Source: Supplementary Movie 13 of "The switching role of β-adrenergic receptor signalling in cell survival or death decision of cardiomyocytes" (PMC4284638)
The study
The authors combine a mathematical model of β-adrenergic signalling with experiments on cultured ventricular heart muscle cells freshly isolated from adult male Sprague-Dawley rats, treated with different doses of the β-receptor agonist isoproterenol (ISO).

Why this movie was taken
It is part of a test of the ERK1/2 branch of the network, using PD98059 ("PD"), a MEK inhibitor that blocks ERK1/2 activation. Two conditions are merged side by side: left, 10 nM ISO alone; right, cells pre-incubated with PD98059 and then given 10 nM ISO. The images are greyscale, and no fluorescent marker is mentioned. Cells were imaged on an automated microscope for 12 h at 1-h intervals (13 frames; printed clock 0:00 to 12:00, hours:minutes). In this study's live-imaging assay, rod-shaped cells with intact sarcomeric structure are counted as surviving. No scale bar is given for the movie.

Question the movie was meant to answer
Over 12 h in 10 nM ISO, does blocking MEK/ERK1/2 signalling make any difference to the shape and survival of the cardiomyocytes?

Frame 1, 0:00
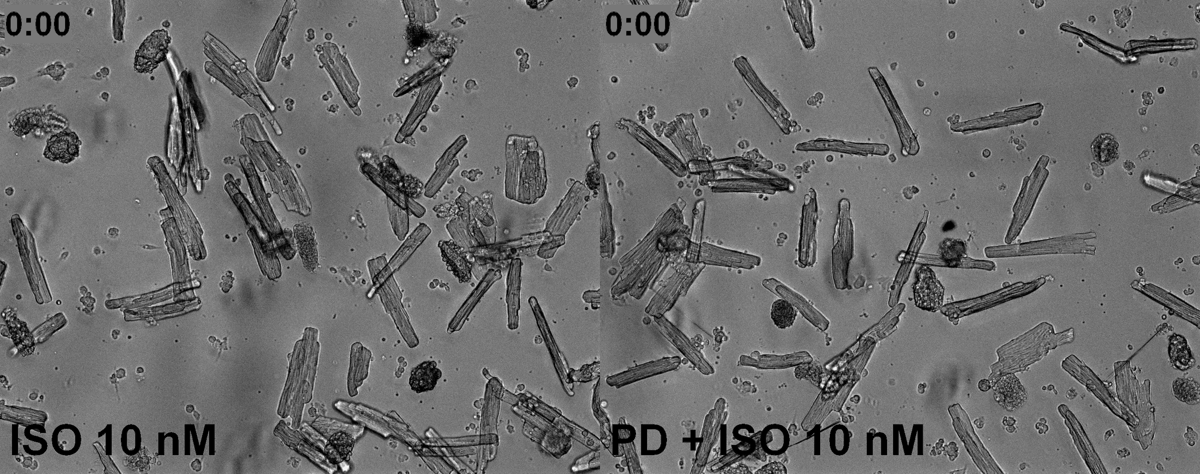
These are adult rat ventricular myocytes, terminally differentiated cells that cannot replace losses by dividing. Myofibrils running the cell's length and anchored at blunt, step-like ends hold each one as a rod, so the shape itself reports an intact contractile lattice and controlled calcium. When ATP or calcium control fails, the myofibrils hypercontract and the rod collapses into a rounded, granular body.

Isoproterenol acts on β-adrenergic receptors, which raise cAMP through Gs and adenylyl cyclase; PKA then increases calcium cycling and contraction. From other work, sustained stimulation can kill myocytes through calcium overload and CaMKII, while the receptors also feed ERK1/2, often a survival pathway. PD98059 blocks MEK, the kinase that activates ERK1/2, so the comparison asks whether that branch restrains the damage at 10 nM ISO.

At 0:00 most myocytes in both conditions are rods with straight edges, and the closer view shows fine internal texture consistent with ordered myofibrils. A few in each are already dark, rounded and rough-surfaced, probably injured during enzymatic isolation rather than by ISO; the small round bodies between rods are probably non-myocytes, blood cells or fragments. Both populations therefore start mostly viable, with some prior death that later counts must discount.

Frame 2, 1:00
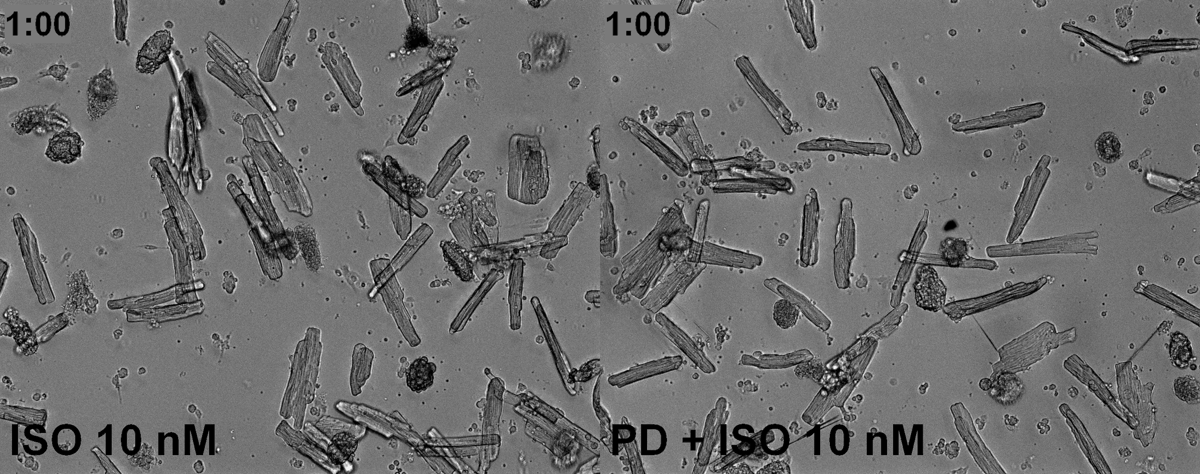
The myocytes in both conditions have come through the first hour with their contractile lattice intact. The rods I can follow keep their length, straight edges and blunt ends, and in the closer view of the ISO-only cells the lengthwise texture persists. I see no clear collapse of a rod into a rounded body. β-receptor signalling and PKA probably act within minutes, but faster calcium cycling or stronger beats would not show in hourly stills. Any harm from 10 nM ISO must therefore build up more slowly, and blocking MEK has not yet exposed a difference.

The ISO-only side has gained a loose granular cluster beside a short rod and a few rounded bodies elsewhere. No rod occupied those places before, so these are probably already-dead cells that drifted or settled in, and should not count as new deaths. Some small cells carry thin processes, which supports their being attached non-myocytes.

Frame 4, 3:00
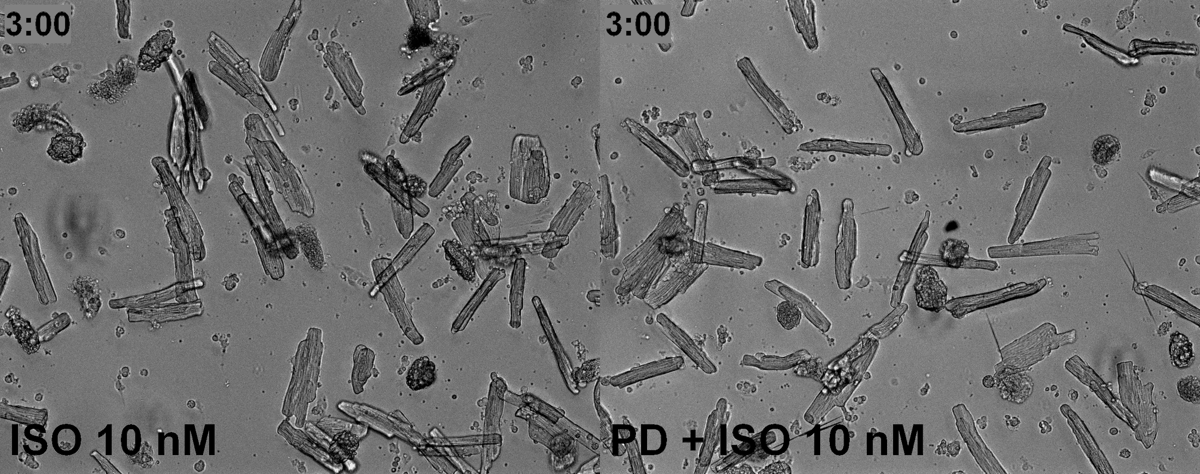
Nearly all myocytes in both conditions are still holding their rod shape after three hours of ISO, with blunt ends and lengthwise texture, and none clearly rounds up. One unusually short ISO-only myocyte is an early exception: it has lost nearly a tenth of its length, too little to call a failure yet. Full hypercontraction shortens a rod drastically and irreversibly, so hourly frames should catch its result. Its absence suggests that ATP supply and calcium control remain adequate, although altered beating would be invisible here. Because PD98059 was given beforehand, ERK1/2 is presumably already suppressed in those cells. If that branch protects, its loss has not yet become lethal, perhaps because damage must accumulate or other survival signals compensate.

Some of the visible movement is by living non-myocytes. In the MEK-inhibited field a small cell that was round at 1:00 puts out a long process by 2:00 and crawls past the end of a rod by 3:00, so it is attached, motile and probably a fibroblast. Other movement is passive: on the ISO-only side a loose granular body shifts against a rounded neighbour by 2:00 and then stays there, which says nothing about new killing.

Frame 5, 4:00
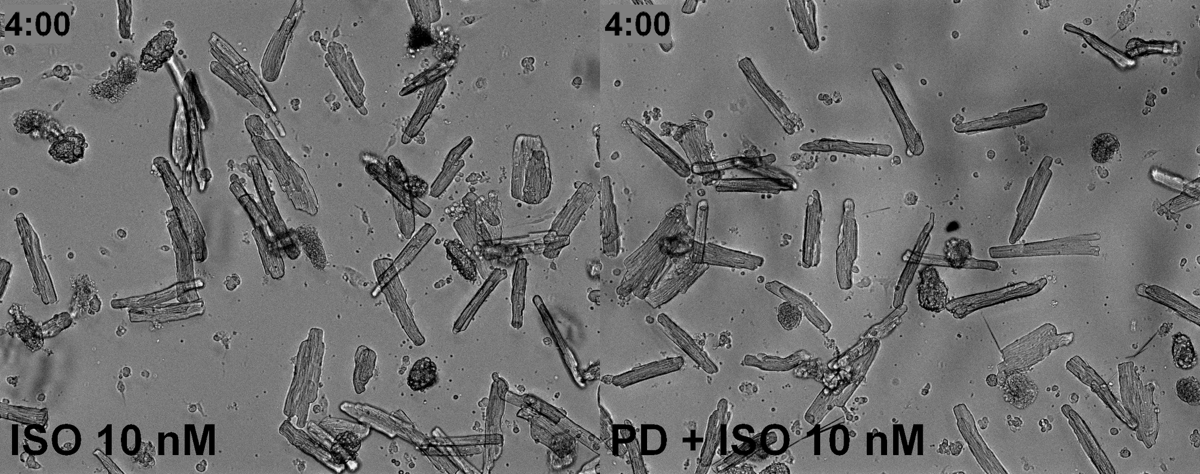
The first myocyte to fail clearly appears in the MEK-inhibited population. In the pair near its upper edge, a rod that was long and straight at 3:00 has lost about a fifth of its length, bent, and swollen at the end touching its partner. That fits the start of contracture, in which calcium overload or falling ATP holds the myofibrils shortened. Two other PD98059-treated cells also change: the free end of a fan-shaped, flat myocyte starts to draw back, and a rod beside a clump of granular remains begins to bend near that clump. If ERK1/2 normally restrains ISO injury, treated cells should give way first. Three cells cannot show this, since isolation damage or contact with remains could also harm them, and the next hours must show whether they worsen.

Just below the pair, the rod tip that looks crumpled is not a failing myocyte: the crawling non-myocyte now lies across it. Most rods in both conditions, including the widely spaced PD98059-treated ones, keep their blunt ends and lengthwise texture. With ISO alone I see no clear new collapse, and a loose granular remnant has shrunk.

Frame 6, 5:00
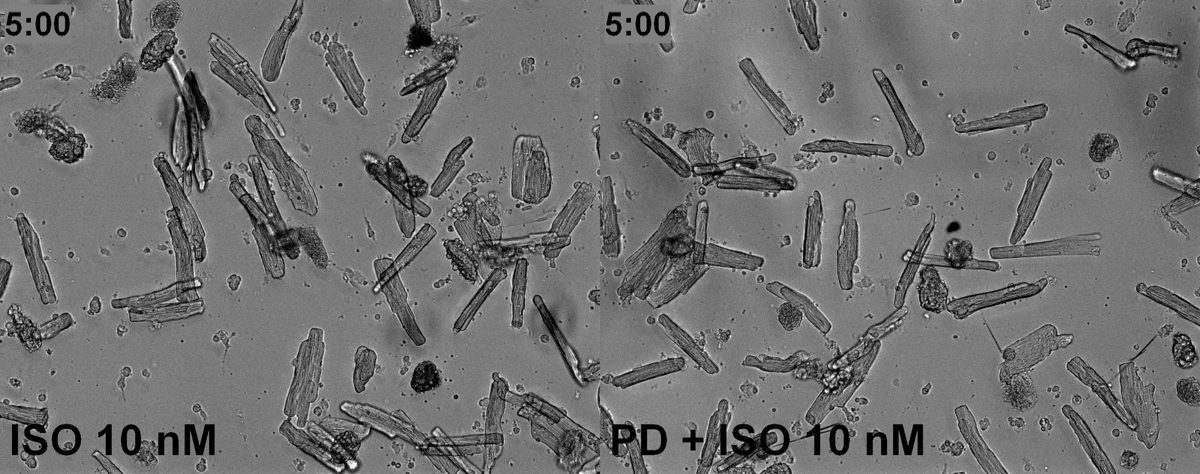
Damage is creeping forward in the MEK-inhibited population, although nothing collapses outright. The fan-shaped flat myocyte draws its free end further back; since 3:00 its exposed part has lost nearly a third of its length, and its lengthwise texture looks more folded. This could be contracture at one end, or loss of that end's grip on the dish. The rod beside the granular clump stays bent. The short, bent cell of the upper pair neither relengthens nor rounds up further, which fits myofibrils held in contracture. The widely spaced PD98059-treated rods keep their stepped or forked ends and lengthwise texture. They are presumably still managing ATP and calcium with ERK1/2 suppressed, so a few stricken cells remain weak evidence that this branch protects.

One subtler change is in a PD98059-treated rod near the margin: the pale cap at its end has become a smaller, rounder knob while the shaft looks unchanged. This is probably local membrane blebbing or remodelling at the detached junctional end, though slight focus drift could contribute.

With ISO alone I see no new rod collapse, and a granular body newly beside an older one is probably a drifting remnant.

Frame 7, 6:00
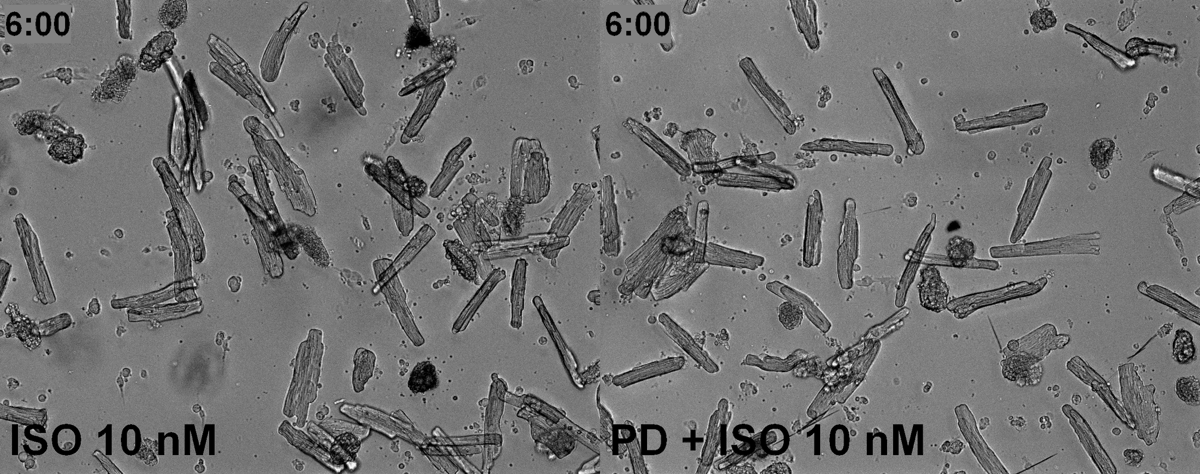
Most myocytes reach the halfway point with their contractile lattices intact, but both conditions now contain cells that are drawing in slowly. In the MEK-inhibited population the bent cell of the upper pair is slightly shorter again while its partner stays extended. In the overlapping group, the end of one broad cell has drawn back and its lengthwise texture has become curved, so its myofibrils are probably shortening or losing their hold at that end; tilt within the pile could contribute. With ISO alone, a slightly curved rod in a stacked group starts to withdraw the end that crossed its neighbour, losing about a tenth of its length since 5:00, and the short isolated myocyte is by now nearly a fifth shorter than at the start. Slow loss of length is therefore not peculiar to cells without ERK1/2 signalling.

Remains of already-dead cells also move. A granular body now lies against an intact broad pair in ISO alone, where no rod stood before; another shifts onto a flat PD98059-treated myocyte, whose outline persists beneath it while the narrow projection at its far end has become a smaller knob. Six hours of 10 nM ISO with MEK inhibited has not produced widespread hypercontraction, so ERK1/2 loss is either well tolerated at this dose or slow to become lethal.

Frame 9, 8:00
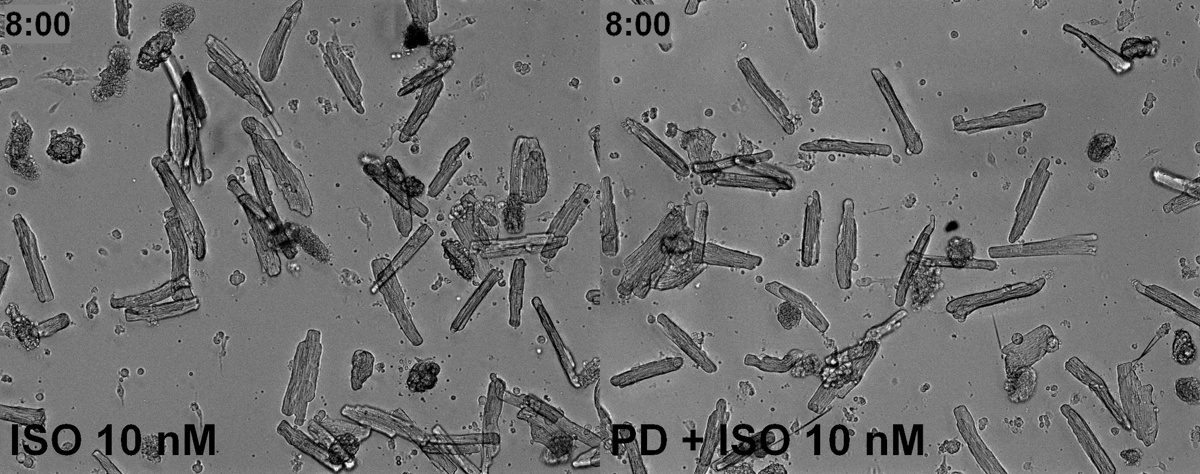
The bent cell of the upper MEK-inhibited pair keeps failing: it shortens at 7:00 and by 8:00 is compact, about half its original length, while the rod touching it stays extended. Progressive contracture fits this best, with calcium overload or falling ATP leaving myofibrils unable to relax, though some of the change could be the cell turning.

Other PD98059-treated myocytes are also losing shape. The broad cell in the overlapping group has drawn its end well back and looks wrinkled. The flat cell has lost the narrow projection at one end, and a rod near the lower margin has begun to bend in its middle and thin beyond the bend. These slow changes may be partial contracture or loss of end attachment, so they are early damage rather than proven deaths.

ISO-only cells are not spared. The stacked rod has lost about a seventh of its length, with its end now crumpled where it overlaps its neighbour, and the short isolated myocyte is about a quarter shorter than at the start. Most rods on both sides still keep straight edges and lengthwise texture. Remains move too: with ISO alone a granular body swings free of its rounded neighbour, and in the PD98059 field one remnant slides off the flat cell while another looks paler and looser, probably disintegrating.

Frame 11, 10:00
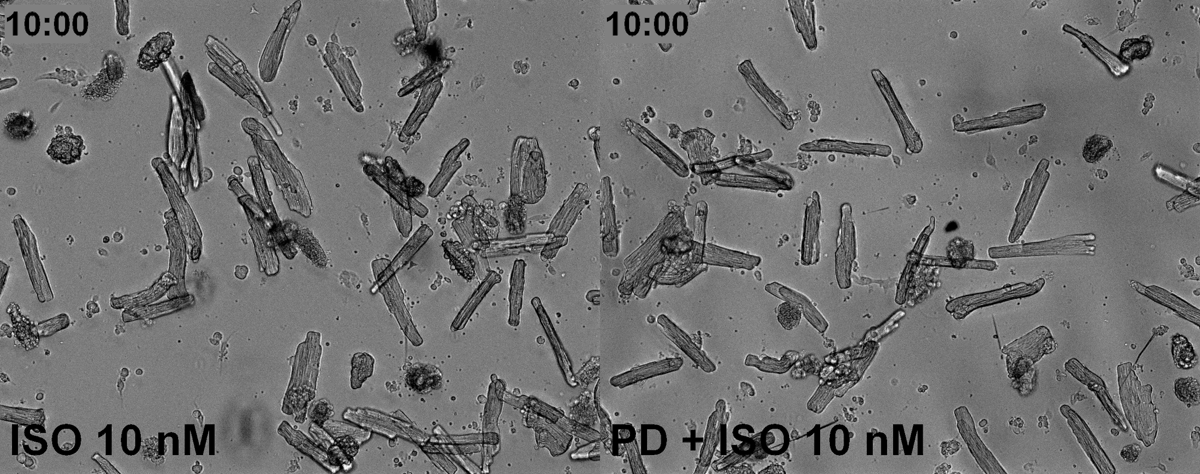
Contracture is now clear with ISO alone. In the stacked group of the close-up, the curved rod has pulled its end back through 9:00 and by 10:00 has largely withdrawn from the neighbour it crossed; it is about 30% shorter than at the start, thicker, and rounded at the end. Failing calcium control or ATP supply could do this, but its slow pace also allows dismantling of sarcomeres from the cell ends, which cultured adult rat myocytes undergo over about two days in serum (PMC7353499). The short isolated ISO-only myocyte keeps shrinking, and a broad cell lying under a granular body begins to wrinkle and bleb along one edge. Other crowded ISO-only rods hold their edges and texture.

In the MEK-inhibited population, the failing cell of the upper pair continues to round up while the rod touching it remains extended, so its failure has not spread by contact. The wrinkled cell in the overlapping group draws in further, and the bent lower rod stays bent. Most PD98059-treated rods are still straight, so MEK inhibition has not caused widespread killing at this dose.

One ISO-only rod near the lower edge has granular material over its lower end, with a rounded body beside it. Its upper shaft remains straight, so settled remains are more likely than membrane breakdown.

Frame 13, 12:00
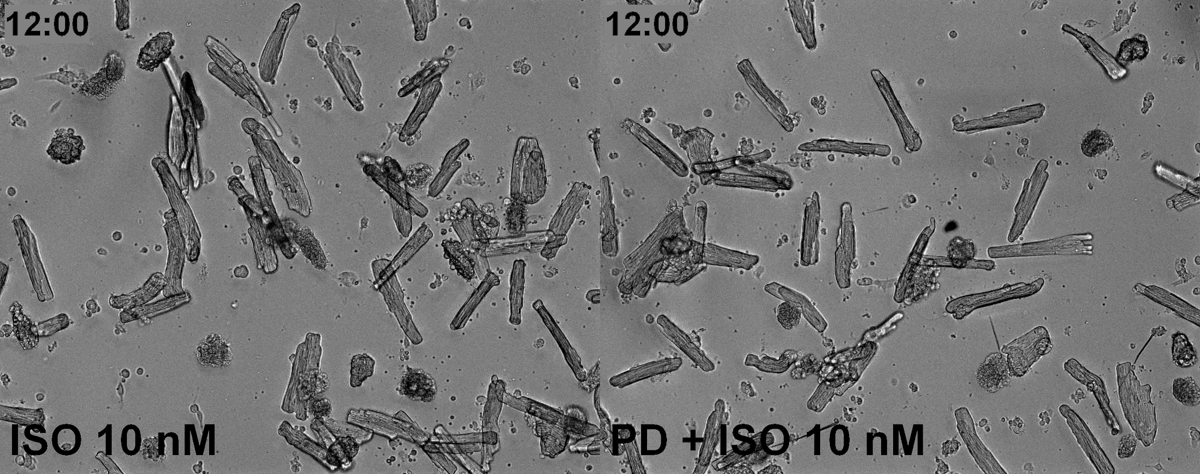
The myocytes finish twelve hours of 10 nM ISO still mostly as rods in both conditions, with damage confined to a minority. The failing PD98059-treated cell of the upper pair has become a compact round body by 11:00, about 40% of its original length, beside its still extended partner; it is the only followed rod that completes the change from rod to round. The lower treated rod is sharply bent and shrunken beyond the bend. As the remnant slides off the flat treated cell, it proves to be clearly shorter, though still flat and textured. The fan-shaped cell, the wrinkled cell in the overlapping group and the rod beside the granular clump all stay shortened.

With ISO alone, the stacked rod settles at about two-thirds of its original length, the short isolated myocyte has lost about 40% and turned coarse in texture, and the broad cell beneath the granular body is shrunken and wrinkled. That makes about six altered treated cells against three with ISO alone. The lean fits ERK1/2 giving some protection, but the numbers are small and one field per condition, without an ERK1/2 readout, cannot establish it.

The lower ISO-only rod that was partly covered reappears intact at 11:00 when the granular body moves off, before being covered again, confirming settled remains.

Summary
Adult ventricular myocytes keep their rod shape while myofibrils are ordered and ATP and calcium control hold. When these fail, the myofibrils shorten and the cell crumples. Isoproterenol drives cAMP and PKA, which raise calcium cycling, and the receptors also feed ERK1/2, which PD98059 should block.

At 0:00 most cells on both sides are rods, with some already dead. Nearly all rods hold through 3:00. In the MEK-inhibited population, one cell of the upper pair loses about a fifth of its length at 4:00, is half its length by 8:00 and round by 11:00. A fan-shaped cell draws in between 3:00 and 5:00, a rod beside a granular clump bends from 4:00, a broad cell in the overlapping group retracts and wrinkles from 6:00, a flat cell loses its narrow end between 5:00 and 8:00, and a lower rod bends from 8:00. With ISO alone, a stacked rod draws back from 6:00, is about 30% shorter by 10:00 and changes little afterwards; a short isolated myocyte shrinks by about 40% over the whole movie; and a broad cell under a granular body wrinkles from about 9:00. Most myocytes on both sides remain rods, and drifting remains account for many other changes.

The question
The movie answers this partly. Blocking MEK produces no large loss of myocytes within 12 h of 10 nM ISO: most rods on both sides are still rods at 12:00. There is a modest lean toward more damage with PD98059, with about six cells clearly shortened, bent or collapsed against about three with ISO alone, and only one, a treated cell, going fully from rod to round. The direction would fit a protective role for ERK1/2, and the study's companion movie at 1 nM ISO is described as showing lower survival with PD98059. But many of the altered cells would still be hard to class as dead, overlap hides some cells, and one field per condition without a PD98059-only control or ERK1/2 readout cannot establish a difference.

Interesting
First, most failing cells here shorten over hours, and several keep lengthwise texture as they do so. In the study's H2O2 movie, by contrast, a rod loses its texture at full length and then collapses abruptly. The slow course could be partial contracture or the dismantling of sarcomeres from the cell ends that cultured adult rat myocytes undergo over about two days in serum (PMC7353499), which would be adaptation and not death. I am fairly sure of the shape change, not of its cause. Sarcomere labels with calcium and ATP reporters, imaged every minute, would separate these.

Second, the upper-pair myocyte rounds up over about seven hours while the cell touching it stays extended, so its failure does not spread by contact. Whether the two were coupled is unknown; dye transfer would test it.

Third, fine straight needles appear in the PD98059 field, including beside the flat cell and at a rod end at 3:00, and also in the PD98059 half of the 1 nM movie. They are probably crystals of the poorly soluble inhibitor, in which case the dissolved dose is uncertain. An ERK1/2 phosphorylation blot and a cell-free well would check this.

Fourth, at least one small non-myocyte is alive and motile, crawling past a rod tip between 2:00 and 6:00 in the PD98059 field. Such cells, probably fibroblasts, could influence survival or clear debris, though I saw no engulfment. Purified versus mixed cultures would test this.

